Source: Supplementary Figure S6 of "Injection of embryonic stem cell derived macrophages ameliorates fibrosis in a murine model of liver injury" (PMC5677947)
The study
The authors make macrophages from mouse embryonic stem cells in culture, compare them with mouse bone marrow-derived macrophages, and test them in mice with liver injury.

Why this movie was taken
It is one of three movies of a live imaging phagocytosis assay. The caption does not name the cells; from the text they are most likely mouse macrophages, but whether stem cell-derived or bone marrow-derived, and whether treated, is not certain. Cells were plated in a 96-well plate 3 days before imaging. Blue: nuclei (NucBlue). Red: plasma membrane (CellMask deep red). Green: pHrodo Green zymosan bioparticles, which are pH-sensitive and made to fluoresce in acidic surroundings such as those inside cells; they were added immediately before imaging. Single panel, Operetta high-content system, 40× magnification, one image every 5 min; the printed clock runs from 0 to 140 min. No scale bar is visible.

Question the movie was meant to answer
Do these macrophages take up the particles, and if so, when, how fast and in how many cells?

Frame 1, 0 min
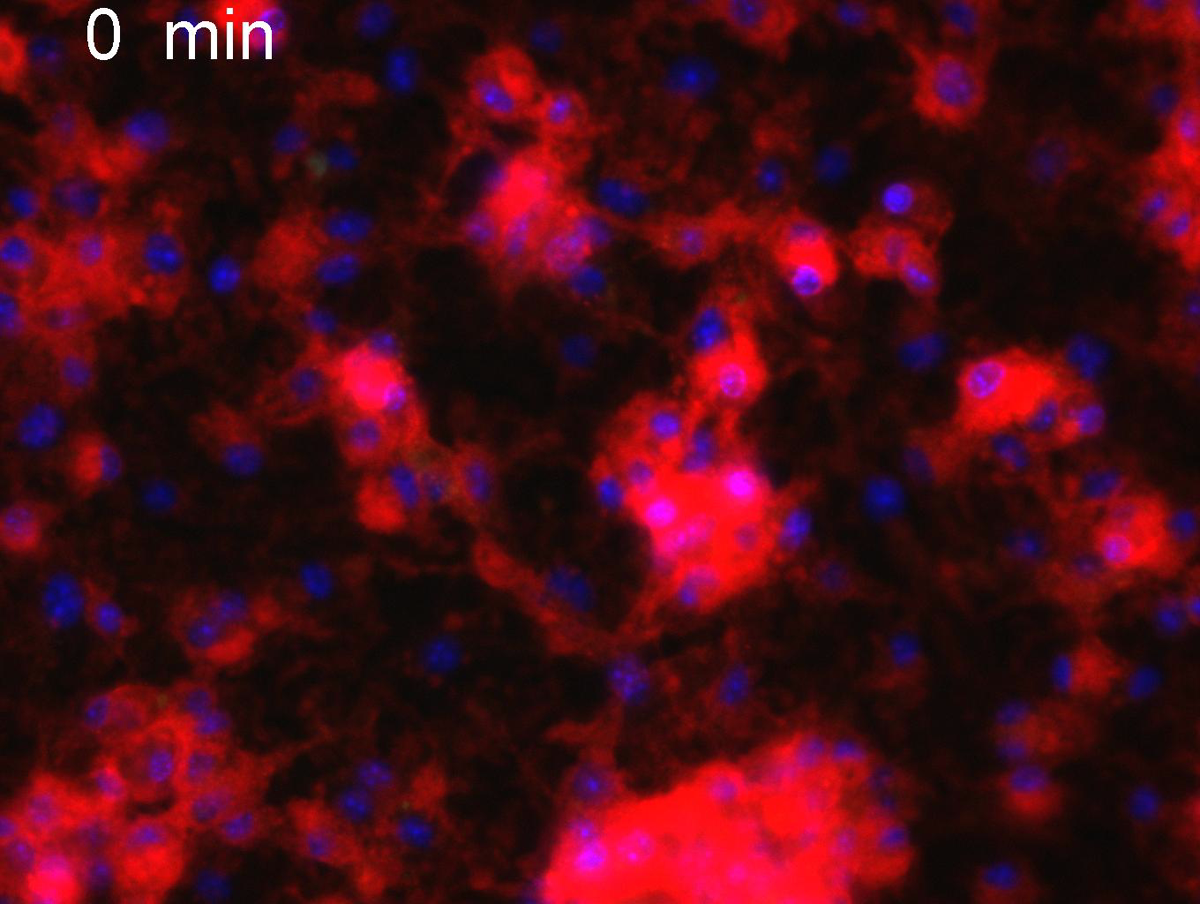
These cells, most likely macrophages, are professional phagocytes at rest just as they meet their prey. Zymosan is yeast cell wall, rich in β-glucan and mannan; in other macrophages, Dectin-1, working with TLR2 and other receptors, binds it and drives actin to push membrane around the particle. The sealed phagosome then fuses with endosomes and lysosomes while V-ATPase pumps in protons. pHrodo brightens as pH falls, so the assay will report particles that have been engulfed and acidified; bound or freshly swallowed ones stay dim, and signal will lag behind uptake.

At time zero the cells have little or no acidified cargo: pHrodo is nearly absent, apart from a few faint hazy patches beside cells, perhaps particles settling out of focus or weakly fluorescent at neutral pH. After three days in culture the population is dense and adherent. NucBlue shows over a hundred mostly rounded, intact nuclei, some lying between clumps where CellMask reveals only thin, spread membrane and fine processes. Other cells gather in multilayered clusters with intense CellMask, probably because membranes are stacked there, though greater dye uptake by some cells is possible. Those clusters blur cell boundaries, so counting which cells eat will be easier among the flat, separate ones.

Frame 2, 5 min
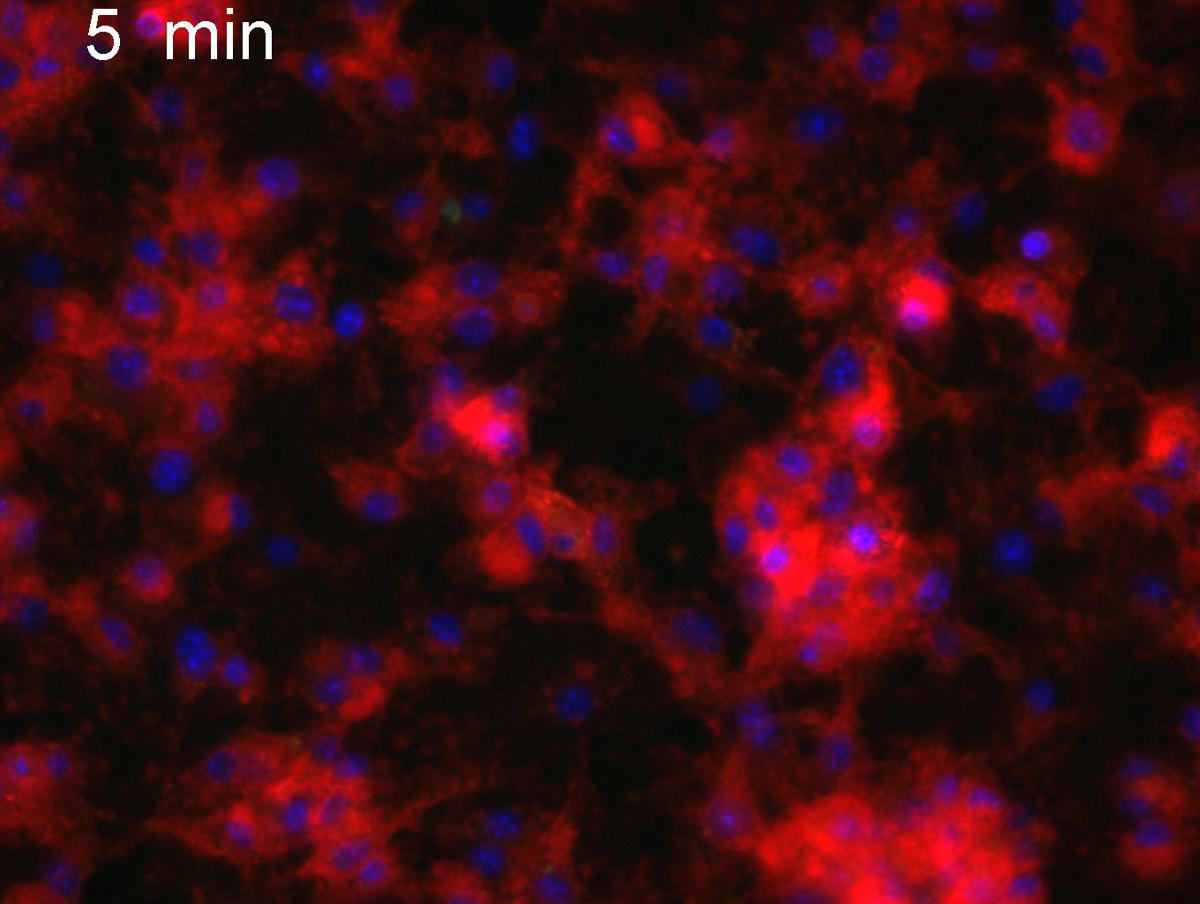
The macrophages are still in the lag between meeting zymosan and acidifying it: pHrodo remains almost absent, with no bright intracellular spots. This doesn't mean they are not eating, because particles may already be bound or enclosed in phagosomes near neutral pH. The faint patch beside one pair of nuclei has kept its place relative to those cells although the whole field shifted, so it is more likely attached to them than drifting, correcting my suggestion that it was settling; whether it is inside is unresolved.

The flat cells keep the same neighbours and spread shape, so there is no wholesale migration toward prey. The clusters changed more: CellMask is less intense and individual nuclei are easier to see, while some intensely stained material over the upper clump has faded or gone. A focus change probably explains much of this, but loosely attached cells on top may also have moved. One cluster cell shows a frilly membrane around its nucleus, possibly ruffling, though sharper focus alone could reveal it.

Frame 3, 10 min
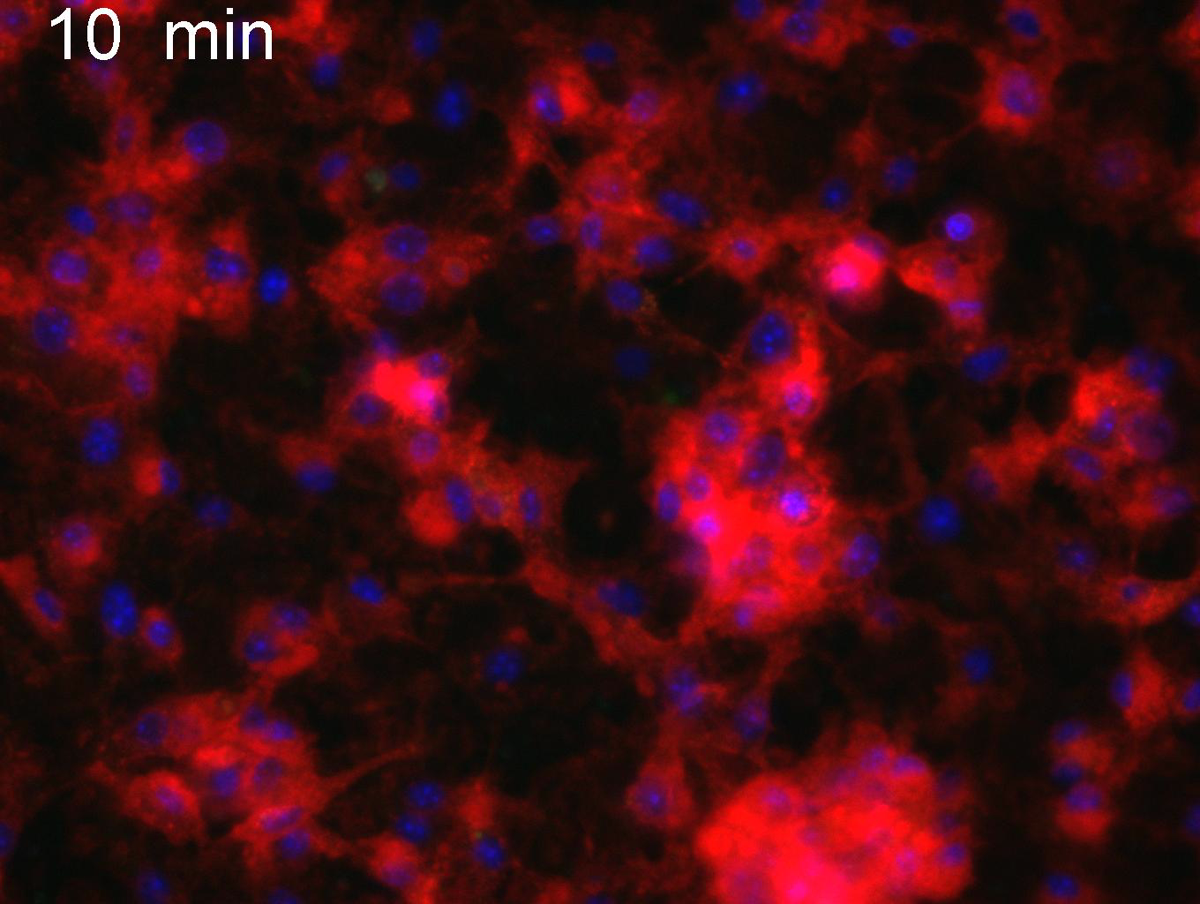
The macrophages remain in the lag before phagosome acidification: ten minutes after zymosan was added, none holds a bright pHrodo spot. One faint, blurred signal has appeared in the thinly stained gap between a dim nucleus and the edge of the central cluster, where none was visible at 5 min. It could be a particle settling from above or caught by a thin lamella, or one beginning to acidify; a single weak spot cannot separate these. The patch beside the paired nuclei still keeps its place and brightness, which fits a bound particle or one in a still near-neutral phagosome, or simply fluorescent debris.

Allowing for another shift of the whole field, most cells keep their neighbours and processes, so any capture so far is local rather than by migration. The frilly membrane around the cluster cell persists, making a focus artefact less likely, but its lack of obvious change gives no evidence of active ruffling. Several nuclei show bright NucBlue foci, probably the chromocentres typical of mouse cells. One nucleus in the clump beside the brightly stained round cell is different: since 0 min its chromatin has been a dense bar, now turned to a new angle. It looks like a metaphase plate seen edge-on, so at least one of these cells is probably in mitosis.

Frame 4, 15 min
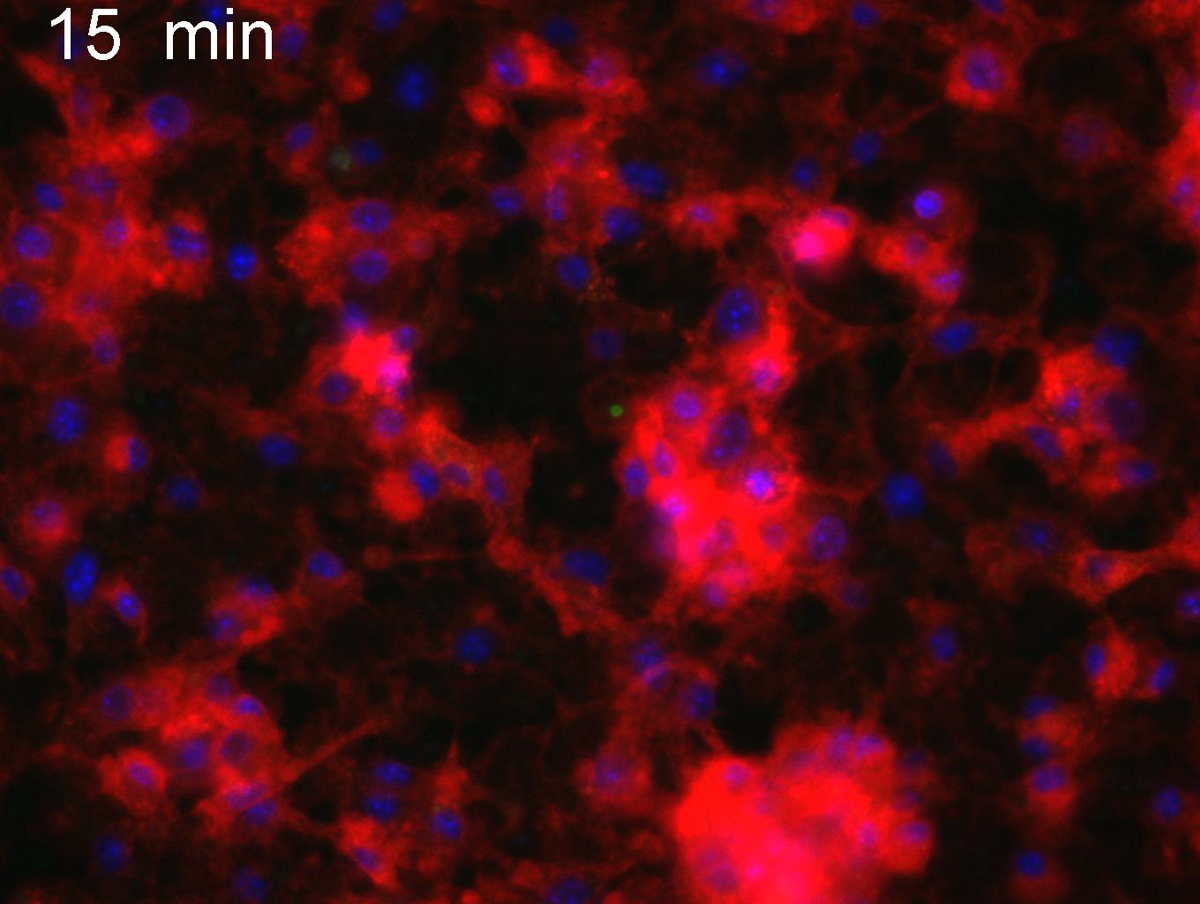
A zymosan particle has probably just come down onto the cell layer beside the central cluster. In the thinly stained gap where a faint haze lay at 10 min, pHrodo now forms a compact, brighter spot over what looks like a very thin, spread lamella. If this is the same particle, it has moved about one nucleus width and now lies farther from both the dim nucleus and the nearest cluster nucleus. That isn't what inward carriage toward a cell body would look like. A loose particle sinking into focus would move and sharpen this way, and zymosan-bound pHrodo is weakly fluorescent even near neutral pH. Early capture by the lamella, with V-ATPase starting to lower phagosome pH, remains possible, but one spot doesn't prove uptake.

The patch beside the paired nuclei stays in place and dim, so it still shows no detectable acidification. Elsewhere most macrophages keep their neighbours and show no clear pHrodo spots: they are still in the lag, or have met no particle. The bar of chromatin in the clump near the bright round cell persists and keeps turning, as a metaphase spindle can.

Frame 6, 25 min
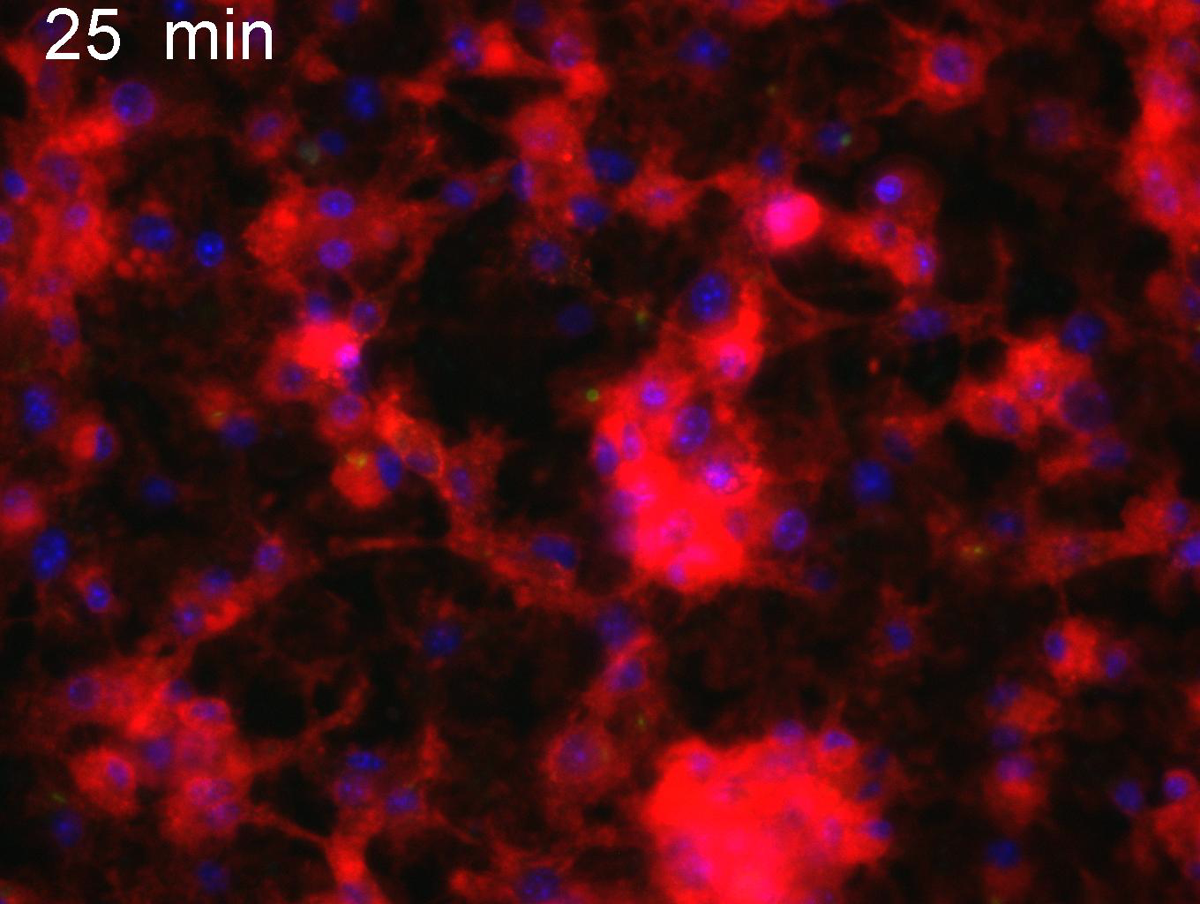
The macrophage population is now leaving the lag: several cells acquire small pHrodo signals, fitting phagosomes that have sealed and begun acidifying after about 20 to 25 min. The clearest lies within the rounded, CellMask-rich cell of the clump left of the central cluster, a hint at 20 min and distinct now. Others appear in a flat cell nearby, beside separate nuclei, and along a thin process above the cluster. They are weak and scattered, as expected if each cell met prey at a different time, but some faint spots could still be surface-bound particles.

The first spot, on the cluster's flank, has kept its place for 10 min as CellMask-stained membrane advances around it. That favours capture, but its brightness is unchanged, so it isn't acidifying detectably. The patch beside the paired nuclei remains dim.

Above the large lower cluster, one cell's nucleus has moved about a nucleus width closer to its neighbour, so some cells are motile, though not demonstrably toward prey. Two adjacent nuclei across the gap from the central cluster have shrunk by about a quarter and brightened since 15 min. Their cells may be rounding up or beginning to condense their chromatin. The probable metaphase plate persists.

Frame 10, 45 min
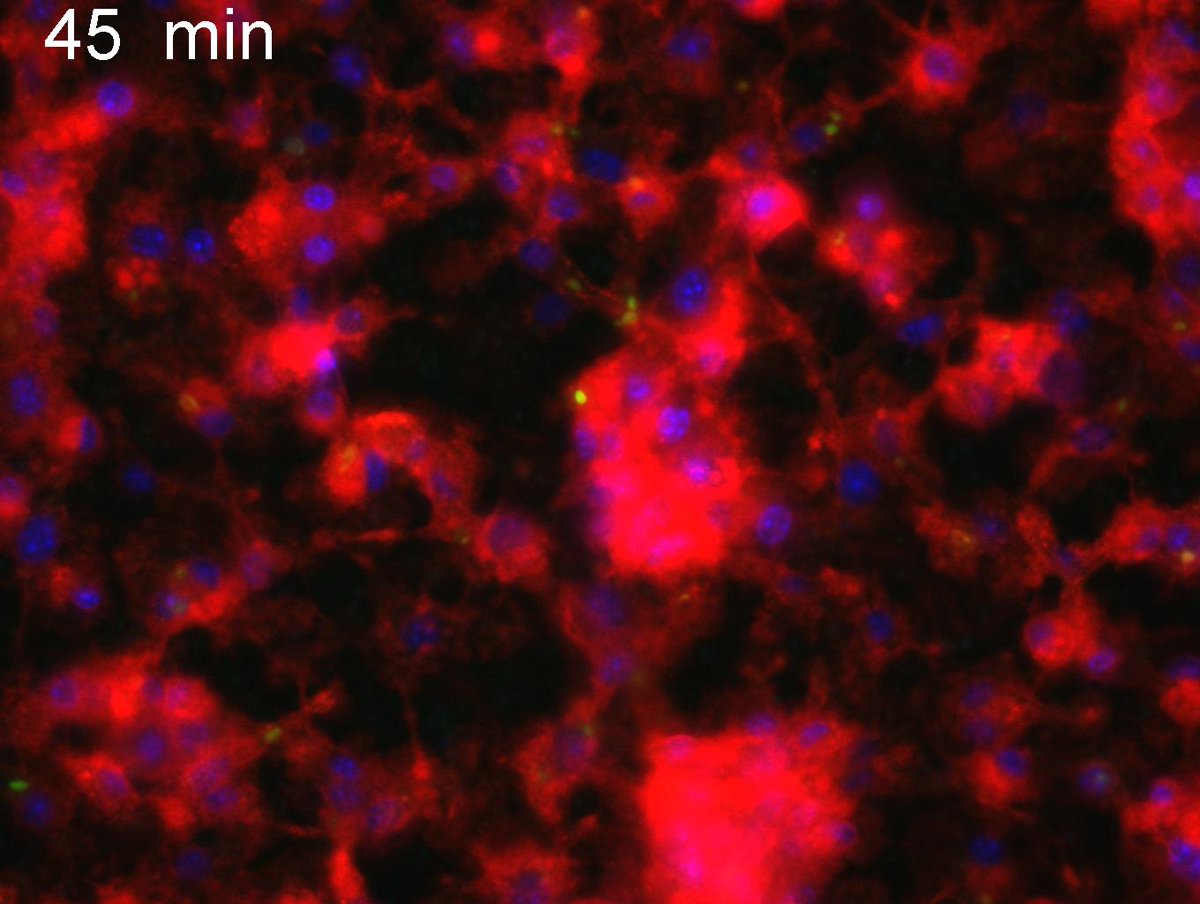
More macrophages are now acidifying cargo, and those that started earlier are going further. The spot on the central cluster's flank brightens nearly threefold between 30 and 45 min and is now one of the strongest, just as CellMask-stained membrane from the cluster closes up to it. That timing strengthens the case for uptake, probably with V-ATPase and lysosome fusion lowering phagosome pH. The dim patch beside the paired nuclei hasn't brightened, so a general rise in detection is unlikely.

The process above the cluster now carries several pHrodo spots, and others lie beside an upper nucleus, suggesting repeated uptake or clumped particles. A new spot appears around 35 to 40 min in the clump beside the brightly stained round cell. In that clump the chromatin bar is gone by 30 min, leaving one rounder, paler nucleus. The cell has probably left metaphase, but I see no separating sister chromosomes, and a second daughter could lie out of focus.

The two adjacent nuclei across the gap are now little more than half their 10 min area and about twice as bright. That fits early chromatin condensation in failing cells, or cells rounding up. Below the left-hand chain, another cell has shifted and become compact. Most cells still show no distinct signal, so onset remains staggered.

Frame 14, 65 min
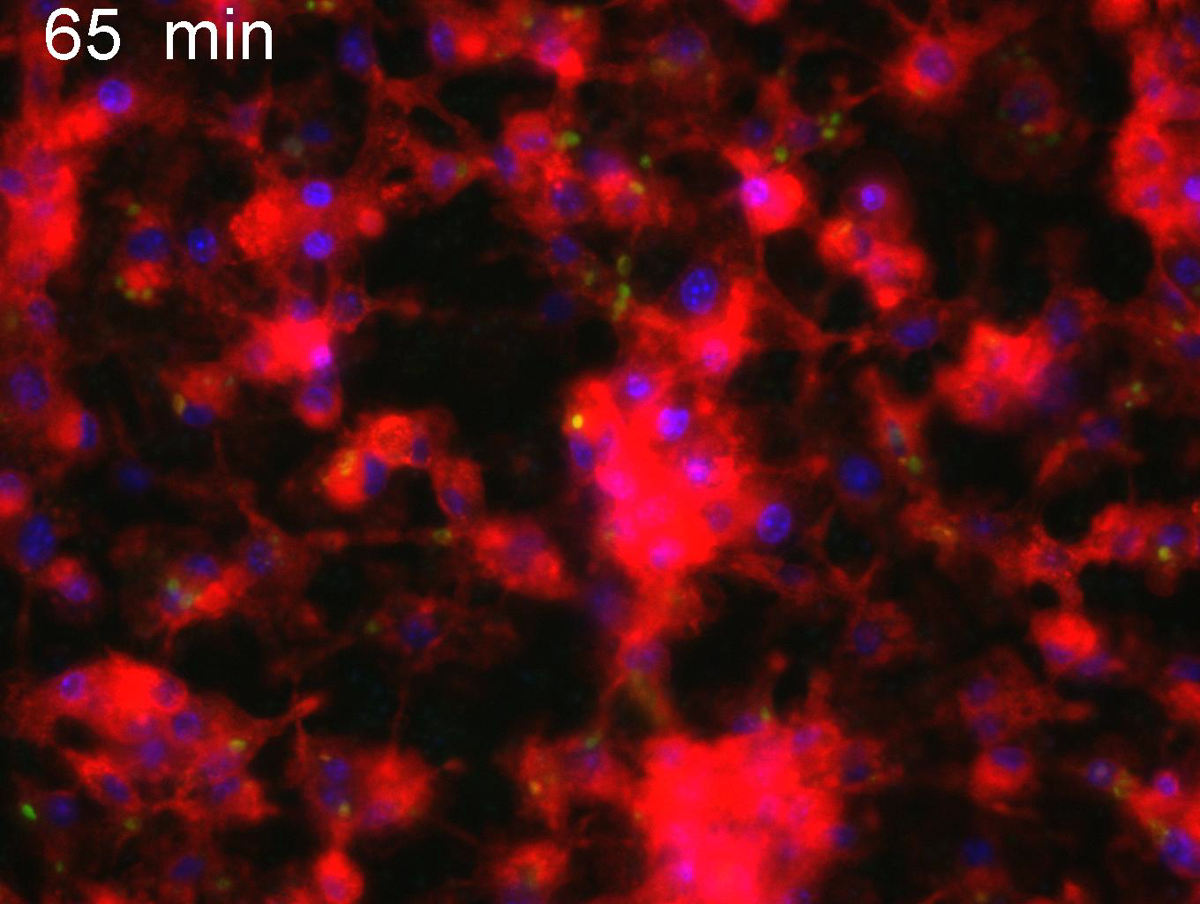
The macrophages have moved from scattered first captures to broader phagosome acidification: total pHrodo in spots more than doubles over these 20 min, and several cells hold more than one spot. A left-hand cell beside paired nuclei and the very flat cell near the upper right now carry groups of spots near their nuclei. This fits repeated uptake and probably inward transport of phagosomes to lysosomes. The persistently dim patch again argues against a general rise in detection.

The flank particle gives the best evidence of engulfment so far. Cluster membrane reached it at 35 to 40 min, as it brightened; the stain thinned on its outer side around 50 min, and is now densest around it. So uptake and acidification probably ran together, though a cell lying over or under the particle, or blur from the thick cluster, could look similar.

Onset stays staggered: one lower cell gains a lasting spot at 50 min, while a flat neighbour shows a faint one only at 65. Cells keep remodelling: the sheet below the central cluster narrows into a strand reaching the lower cluster, and diffuse pHrodo now lies along it, probably cargo out of focus. Many cells still lack clear signal, and the clusters may hide some.

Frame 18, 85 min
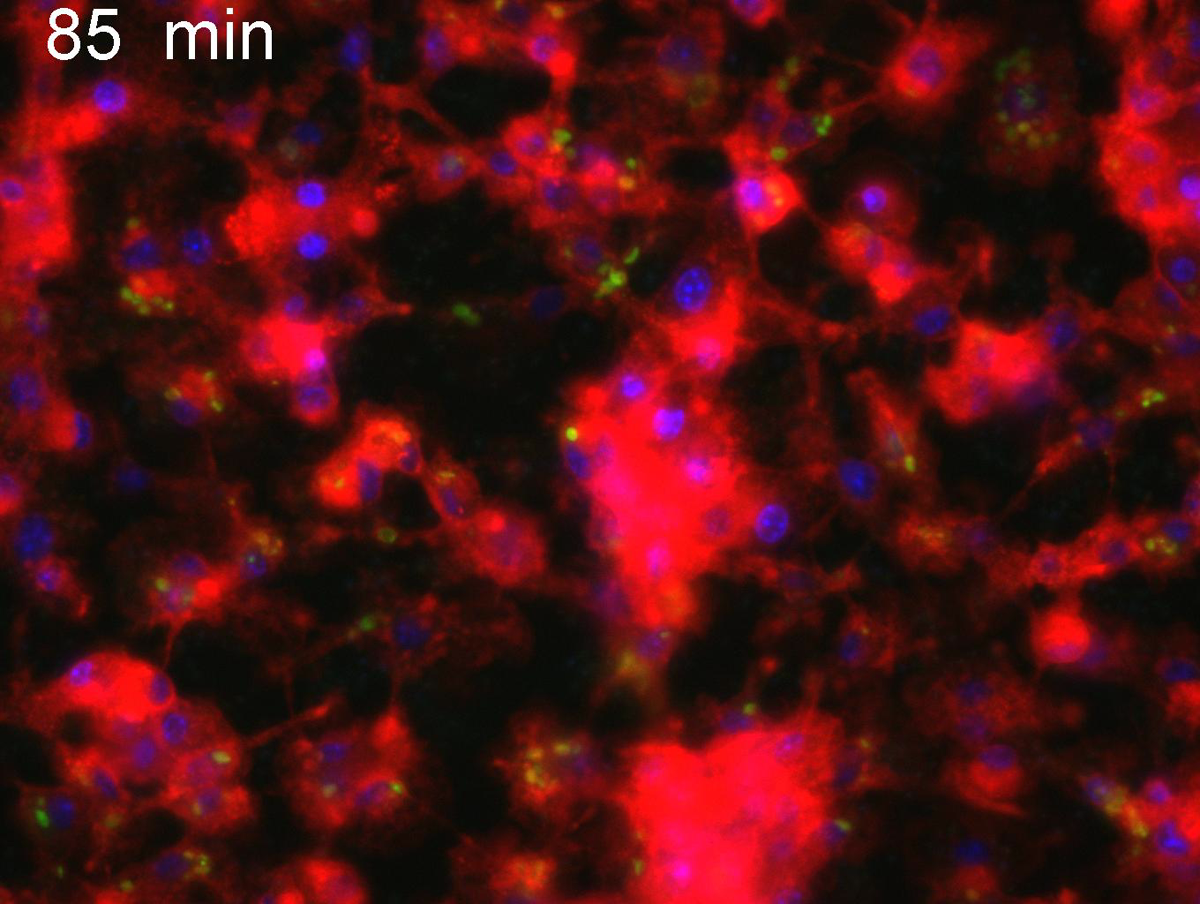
The macrophages now mostly add to loads they already carry, so repeated uptake and continuing acidification contribute more than first captures. The very flat cell near the upper right goes from a few faint pHrodo spots to many around its nucleus, and the cell beside the large lower cluster gathers a dense perinuclear group. This fits dynein pulling phagosomes along microtubules toward lysosomes, though neither is labelled. Cells with almost no signal beside loaded ones suggest real differences in appetite or in access to prey.

First signals still appear: the elongated cell in the left-central chain gains distinct spots at about 80 min. In the gap left of the central cluster, a row of spots lights up along a thin process at 75 to 80 min, then becomes a compact group by 85, probably through transport or process retraction. One particle on another process looks hollow, as expected if dye labels the yeast-wall shell.

The strand below the central cluster shortens and thins, so cells keep remodelling while they digest or feed.

